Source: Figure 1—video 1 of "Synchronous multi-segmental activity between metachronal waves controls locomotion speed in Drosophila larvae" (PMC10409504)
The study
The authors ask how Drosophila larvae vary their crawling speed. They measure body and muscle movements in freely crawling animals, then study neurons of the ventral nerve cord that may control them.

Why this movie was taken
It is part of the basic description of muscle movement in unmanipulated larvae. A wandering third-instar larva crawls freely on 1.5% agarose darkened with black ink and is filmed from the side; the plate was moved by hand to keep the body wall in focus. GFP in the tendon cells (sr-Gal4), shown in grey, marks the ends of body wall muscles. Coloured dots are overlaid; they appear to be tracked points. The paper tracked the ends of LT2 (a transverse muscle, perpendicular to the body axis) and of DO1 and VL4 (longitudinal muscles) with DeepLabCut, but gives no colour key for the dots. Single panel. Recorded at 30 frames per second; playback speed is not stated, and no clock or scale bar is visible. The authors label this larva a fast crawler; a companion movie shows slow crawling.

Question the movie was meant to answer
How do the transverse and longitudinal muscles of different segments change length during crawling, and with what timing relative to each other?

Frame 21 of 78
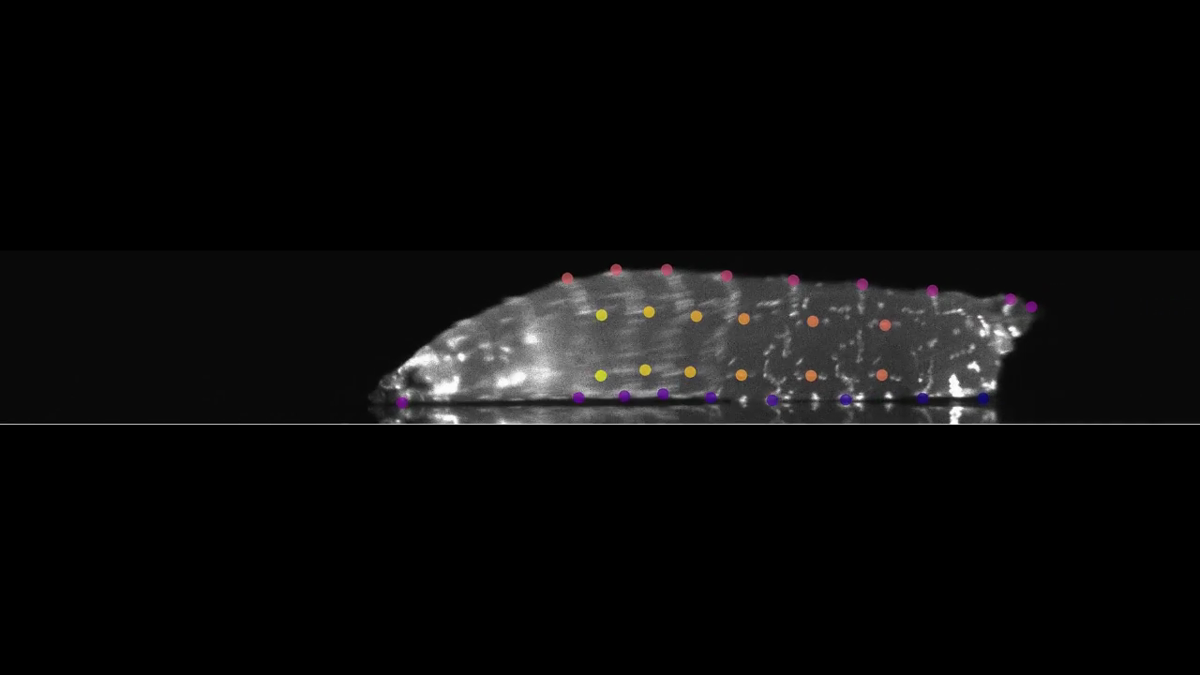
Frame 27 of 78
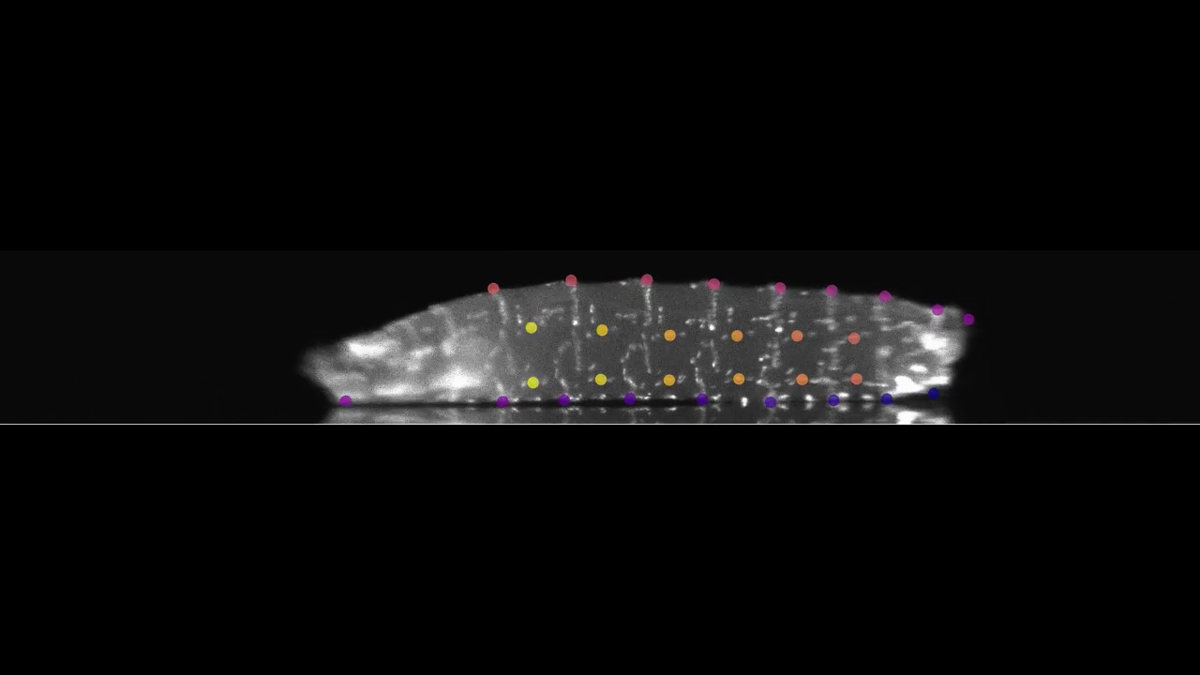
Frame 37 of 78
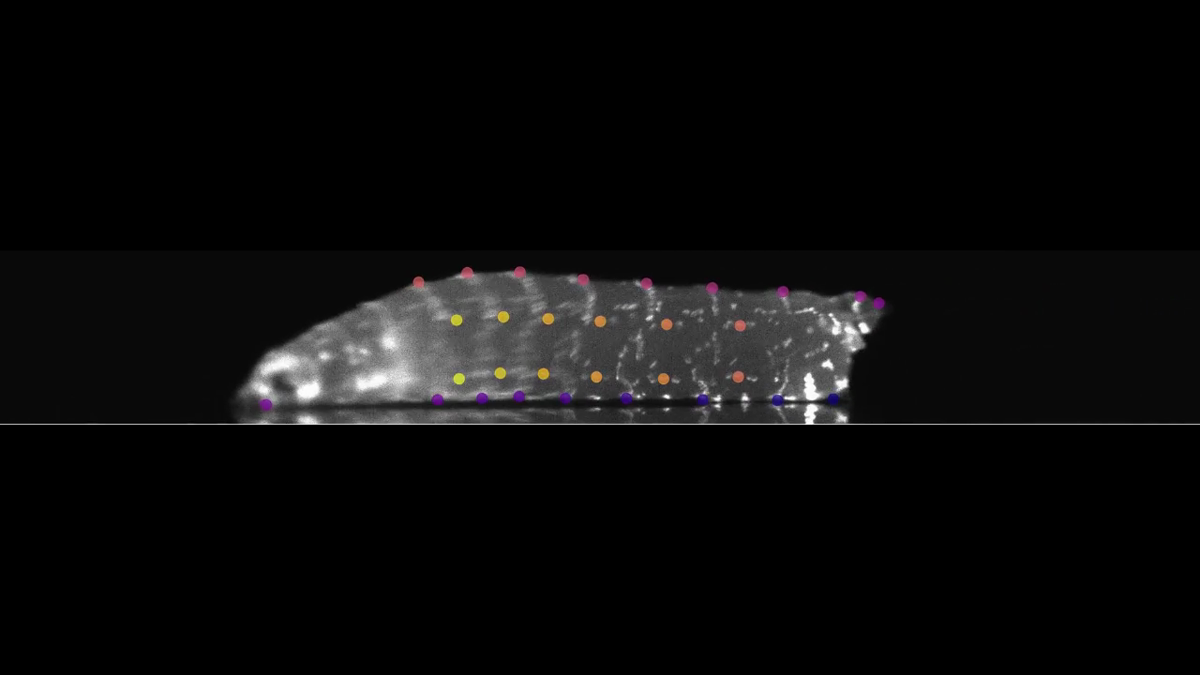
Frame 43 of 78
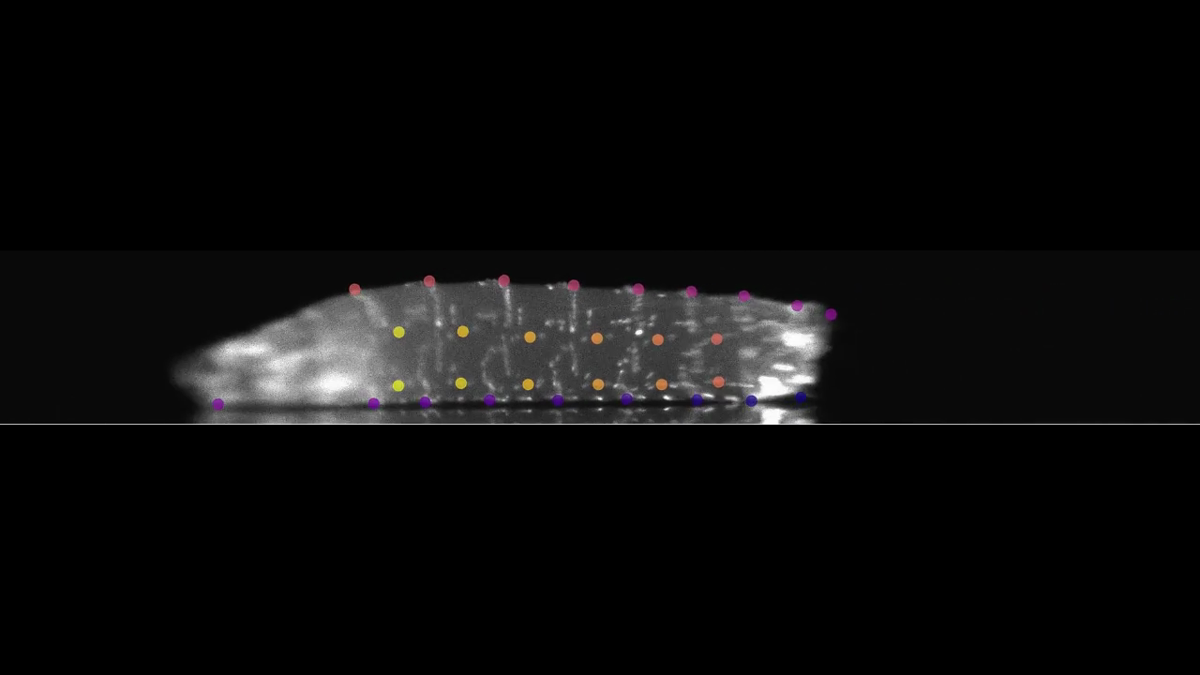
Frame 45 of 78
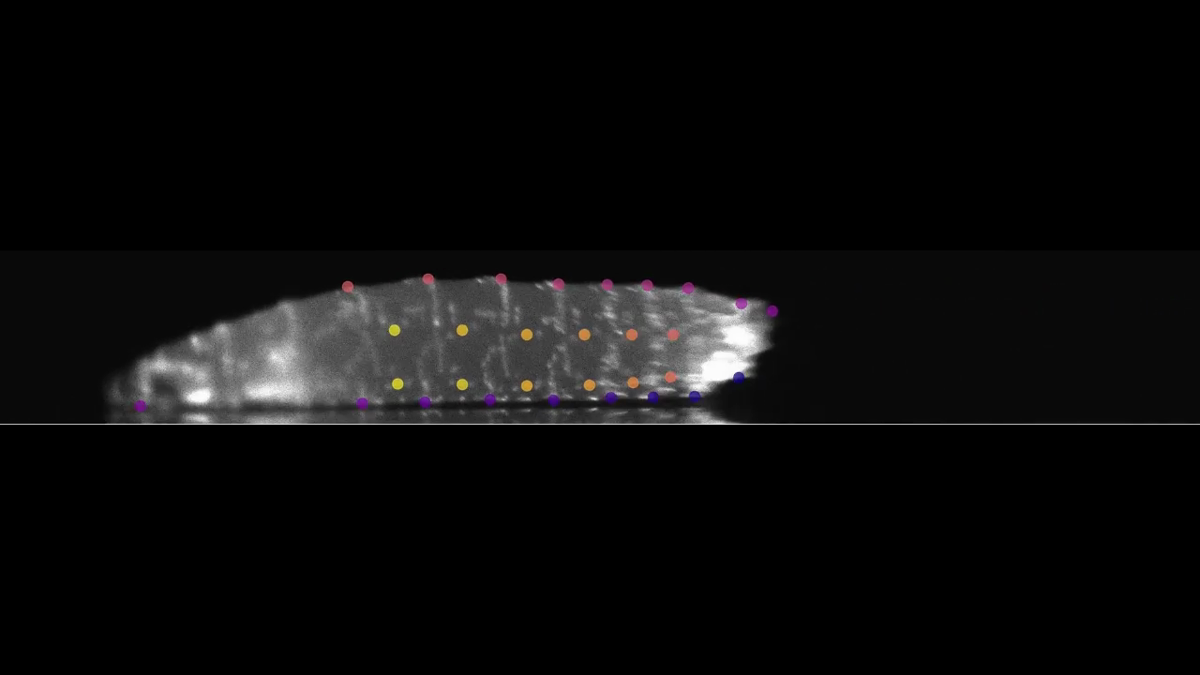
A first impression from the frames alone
The flank between LT2 and the dorsal edge widens as LT2 narrows, so the flank does not slim uniformly. Seen (approximate readings from the sheets, fourth pair): when the LT2 span is long (about 35-38 pixels; frames 21, 36, 51, 67) the gap above it is about 25-27. When LT2 is short (about 27-28; frames 27, 43, 60) the gap is about 32-33. The gap below changes less. Body height falls only about 7-8 pixels where LT2 loses about 8-9, so LT2 accounts for all the slimming. Inference: passive slimming from lost fluid or lengthwise stretch should shrink all flank arcs together, so this opposite change favours local active LT2 pull, with the dorsolateral wall stretched in return. A body roll should move both LT2 ends similarly, but between frames 1 and 11 the upper end drops about 12 pixels and the lower about 4. Foreshortening near the dorsal outline remains a concern.

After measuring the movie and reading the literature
Flank slims unevenly; upper-flank stretch stays unproven
In two crawling fly larvae the side muscle shortens far more than body height falls, and the strip of flank above it often looks wider, but one side view cannot tell real stretching from curved skin turning into view.

Two needed tests could not be run: true three-dimensional arc length (each movie gives one view) and crawling with the LT muscles silenced. A third, roll, was run and gave only weak support. The mechanism is therefore open.

What is seen is firm. When the lateral transverse muscle LT2 is short, the larva is slimmer, but not evenly. In the fast larva's fourth marked segment LT2 falls from 59.3 to 44.4 px and height from 125.1 to 115.8, while the dot-based gap above LT2 rises from 41.0 to 50.2. Measured to the outline itself, the rise is 6.4 px there and 1.8 to 10.6 px over all six segments, largest at the rear, and occurs in 17 of 18 segment-strides. In the slow larva it occurs in 7 of 12 segment-strides: segments 4-6 widen, 1-3 do not, although LT2 shortens more.

The boldest claim kept is that uniform slimming fails: in 12 of 12 segments of two larvae the gap lies above the fall that scaling with height predicts, and LT2 loses a larger share than height in all 12. That agrees with local LT2 shortening, which the paper already plots. It does not show that the pull is active here, since uneven wall stiffness could do the same.

Whether the upper flank is stretched is undecided. Tendon ends visible above LT2 show that in fast segments 3-5 most extra space opens next to the outline, with row-to-LT2 changing by about 2 px or less. This is where a curved surface turns into view. Yet a constant arc on a circular section matches only 5 of 12 segments within 1.5 px; four exceed it and three fall below. If body width stays fixed, the same data imply lengthening of 4-20% in the fast larva, and its segment 6 lengthens under all six models tried. That is evidence for stretch. The slow larva's weak response, and its gap lagging LT2 by 3-8 frames, are evidence against.

Roll cannot be dismissed as the reader did: the lower LT2 end falls in 6 of 6 fast segments and rises in 6 of 6 slow ones. But dorsal and ventral arcs do not trade off as pure roll requires (slopes -0.12 to -0.29), so roll is at most part of the answer.

Figures 1, 5, 6, 8 and two supplements plot muscle lengths, not this gap. Circumferential contraction by transverse muscles is in print (PMC6572865). What is left as new is a modest geometric detail in two larvae.

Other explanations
1) Real lengthening of the dorsolateral wall. For: fast segment 6 lengthens 13-20% under all six cross-section models and widens in 3 of 3 strides; fast segments 4-5 lengthen 2.5-14%; the failed row track in fast segment 6 also points that way (row-to-LT2 13.2 to 21.7) but is unreliable. Against: the slow larva shortens LT2 more yet widens the gap less or not at all, and slow segment 3 row-to-LT2 shrinks 20.9 to 15.9. About 0.25-0.3. 2) Body roll or tilt per stride added in the fast larva. For: the lower LT2 end falls 2-5 px in 6 of 6 fast segments and rises in 6 of 6 slow segments. The reader's test (unequal end movement excludes roll) is not valid, since contraction plus roll also gives unequal movement. Against: roll predicts opposite, equal changes of dorsal and ventral arcs, yet the slope per segment is only -0.12 to -0.29 and r -0.19 to -0.35, and the across-segment r is -0.52. Odd-even segment agreement of r 0.96 is not decisive, as all segments cycle together. A minor contributor, about 0.15 as main cause. 3) Passive uniform slimming: contradicted in 12 of 12 segments, below 0.05; but passive slimming with uneven wall stiffness is not excluded. 4) Dot or tracking error: dots sit on visible tendon ends and raw tendon rows move too; border placement explains part of the dot-based size. About 0.1.

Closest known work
Nearest: PMC10409504 (source, opened): same movies and LT2 shortening; what is left is only the gap above LT2 and its comparison with height. PMC6572865 (opened): says transverse muscle activation induces circumferential contraction, antagonistic to longitudinal contraction; no division of the flank into arcs in the passages found. PMC10499525 (review, opened): longitudinal and transverse timing; no flank geometry in passages found. PMC6624193 (opened): volumetric imaging of crawling larvae, the kind of data needed, but on sensory dendrites, not LT2 or dorsolateral arc. PMC9199175 (opened): neuromechanical model; my search words hit only a reference list. Heckscher 2012 was not opened.

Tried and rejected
My first reading, that the widening was mainly a projection artefact plus roll, was too strong: the constant-arc prediction fits only 5 of 12 segments, and the framewise roll test gave slopes far from -1. Cross-section models of differing width gave conflicting signs for the dorsal arc, so no model is preferred. Dot-based gap replaced by the outline gap. Regression on LT2 span and DO1 length not relied on, as predictors are correlated; in slow segments 1-3 the gap went with DO1 length (r -0.56 to -0.66) more than with LT2. Lag analysis: LT2 lag 0 in both larvae; fast gap lag 0-1 in segments 2-5 and 8 (r 0.21) in segment 1; slow gap lags 3-8, so in the slow larva the gap is not simply locked to LT2. Row tracking in fast segment 6 failed; a montage did not settle it. Searches found no direct test.

